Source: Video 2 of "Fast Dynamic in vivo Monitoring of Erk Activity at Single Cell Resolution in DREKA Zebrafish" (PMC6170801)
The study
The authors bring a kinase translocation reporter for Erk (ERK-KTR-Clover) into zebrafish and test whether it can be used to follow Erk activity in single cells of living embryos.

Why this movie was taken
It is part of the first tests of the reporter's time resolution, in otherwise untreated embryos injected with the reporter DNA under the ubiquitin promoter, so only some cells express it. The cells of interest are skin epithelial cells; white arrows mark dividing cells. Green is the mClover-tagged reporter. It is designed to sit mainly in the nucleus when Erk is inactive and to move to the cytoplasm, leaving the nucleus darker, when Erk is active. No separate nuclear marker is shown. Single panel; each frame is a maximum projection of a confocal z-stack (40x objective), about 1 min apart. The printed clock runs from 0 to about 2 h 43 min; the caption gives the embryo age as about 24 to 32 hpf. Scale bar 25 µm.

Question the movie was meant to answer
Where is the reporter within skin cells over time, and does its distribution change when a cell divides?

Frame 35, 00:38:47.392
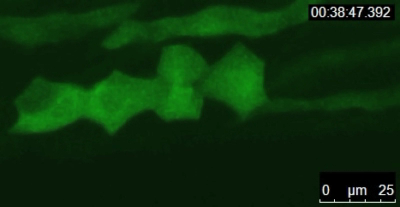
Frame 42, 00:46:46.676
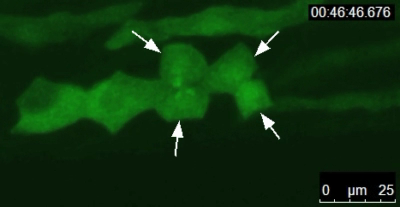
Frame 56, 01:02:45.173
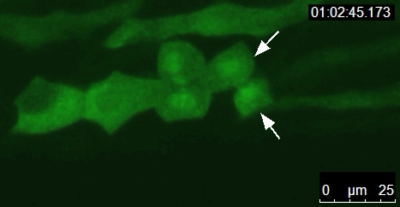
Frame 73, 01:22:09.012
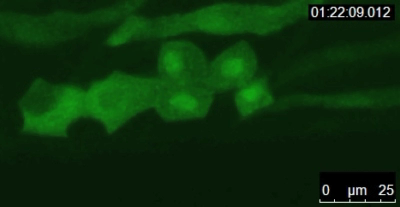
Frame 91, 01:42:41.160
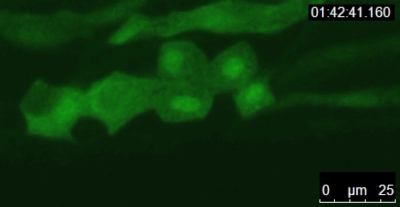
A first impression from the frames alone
All four older daughters hold reporter in the nucleus for most of two hours, unlike their mothers. Seen: bright nuclear ovals form about 20 min after cleavage and persist until at least the last few minutes, whereas both mothers had weakly contrasted or dim nuclei before mitosis. Established: low Erk activity favours nuclear reporter. Inference: early interphase may be a lasting low-Erk state in this skin. Newly built nuclei could instead export poorly, or loss of Cdk activity could contribute. The background asks about change at division but does not predict such a long plateau.

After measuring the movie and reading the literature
Newborn skin cells keep Erk reporter in nucleus
After two fish skin cells divided, all four daughters held an Erk-activity reporter in their nuclei for about 100 minutes, which the authors already reported from this movie as a sign of low Erk activity, and three of the four began to lose it in the last few minutes.

What cannot be tested here comes first. No phospho-Erk stain, MEK inhibitor, phospho-dead reporter or nuclear marker is available for these dividing cells. The movie shows where the reporter is, not why.

What is seen is solid. Two skin cells divide near 38 and 46 min, and in 4 of 4 daughters the reporter gathers in the re-formed nucleus. The nuclear-to-cytoplasmic ratio reaches 1.5 at frames 42-52 and settles at about 1.9-2.1. Five other ways of measuring give plateaus of 1.7-2.2, and nuclear excess throughout frames 52-137. Non-nuclear spots give about 1. The contrast with the mothers is clear for the mid-row cell (0.92 to 0.76) and weaker for the end cell (0.94-1.03); an undivided neighbour stayed at or below 1.

The plateau does not reach the last frame intact. In frames 138-144, 3 of 4 daughters fall under all five settings and one does not. Cell edges stay sharp, but a muscle reference ratio also slips by 4-7%, so a small optical part cannot be ruled out. In the third division one daughter keeps a modest nuclear excess for the 17 min available and the other loses it, which counts against a fixed rule. I first suspected a shared activating event because an undivided cell seemed to darken too; that measurement did not hold up and I dropped it.

The best explanation is low reporter phosphorylation, mostly low Erk activity. Reporter mutants and inhibitors in the paper show that phosphorylation and MEK set its position, and phospho-Erk is lost around mitosis in early embryos. Cdk1 loss may contribute, since this reporter responds to Cdk1. Weak export from new nuclei is not excluded: the daughters look more nuclear than trametinib-treated skin, although that comparison is loose.

This is the authors' own finding. Their text says the reporter stays in both daughter nuclei, 'indicating low Erk activity', citing this movie, and Figure 1F shows these cells at 1:00:28. I ran that text search alongside my first measurements, not strictly after them. Related lows are published in blastula (5-45 min) and endothelium. What remains is a duration, about 100 min, and a late fall in 3 of 4 cells, from two mothers in one embryo, with no repeat in the two other movies opened.

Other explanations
1) Loss of Cdk1 activity: this ERK-KTR responds to Cdk1 and mitotic skin cells still read active under trametinib. It may add to the swing from mother to daughter, but cannot alone keep reporter nuclear if Erk is active, given undivided interphase neighbours at or below 1 (inference). About 0.1. 2) Weak export or strong import in rebuilt nuclei: for, daughter N/C of about 2 against a median of 1.26 in 88 spots of trametinib-treated skin, and beyond the paper's usual C/N range of 0.6-1.5; age, line and overlapping layers differ, so weak. Against, a plateau flat for about 60 min and then a fall in 3 of 4. Not excluded, about 0.15. 3) Thick nucleus under thin cytoplasm in a maximum projection: may inflate the ratio, but does not by itself explain the time course. About 0.05 as sole cause. 4) Bleaching, saturation, choice of ring: excluded for the plateau. 5) Reporter entering at envelope breakdown: fits the rise to about 1.1-1.3 before cleavage, not the later plateau.

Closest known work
Nearest: PMC6170801 (opened, the source): same movie, cells, observation and low-Erk reading. Left as new: only the measured length (about 100 min, 4 cells) and the late fall (3 of 4). PMC7615346 (opened): 'mitotic erasure' in zebrafish blastula and Drosophila, phospho-Erk loss shown, reactivation in 5-45 min, and it cites the skin result; differs in tissue, in its Cdk1-insensitive reporter and in faster recovery. PMC8175085 (opened): endothelial tip cells, reporter nuclear through cytokinesis, tip daughters reactivate while stalk daughters stay nuclear, most asymmetric at about 21 min; warns about envelope breakdown. PMC6337290 (opened): blastula FRET sensor high at mitotic entry, low in other phases. PMC4337632 (opened): mouse-skin ERK waves tied to G2/M; no daughter plateau in passages read. PMC9167624 (opened): Drosophila ERK-KTR; no daughter-cell result in the passages found.

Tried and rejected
A shared Erk-activating event reaching an undivided neighbour was considered and dropped: with a fixed region the left cell went 0.99 to 0.85 at frames 135-137, but it was already 0.85-0.90 at frames 123-127 and the cell was moving; tracking its nucleus failed because the search ran to the box corners. Phase correlation and Laplacian sharpness were dominated by fixed arrows. Movie 1 was searched for divisions, none could be followed.

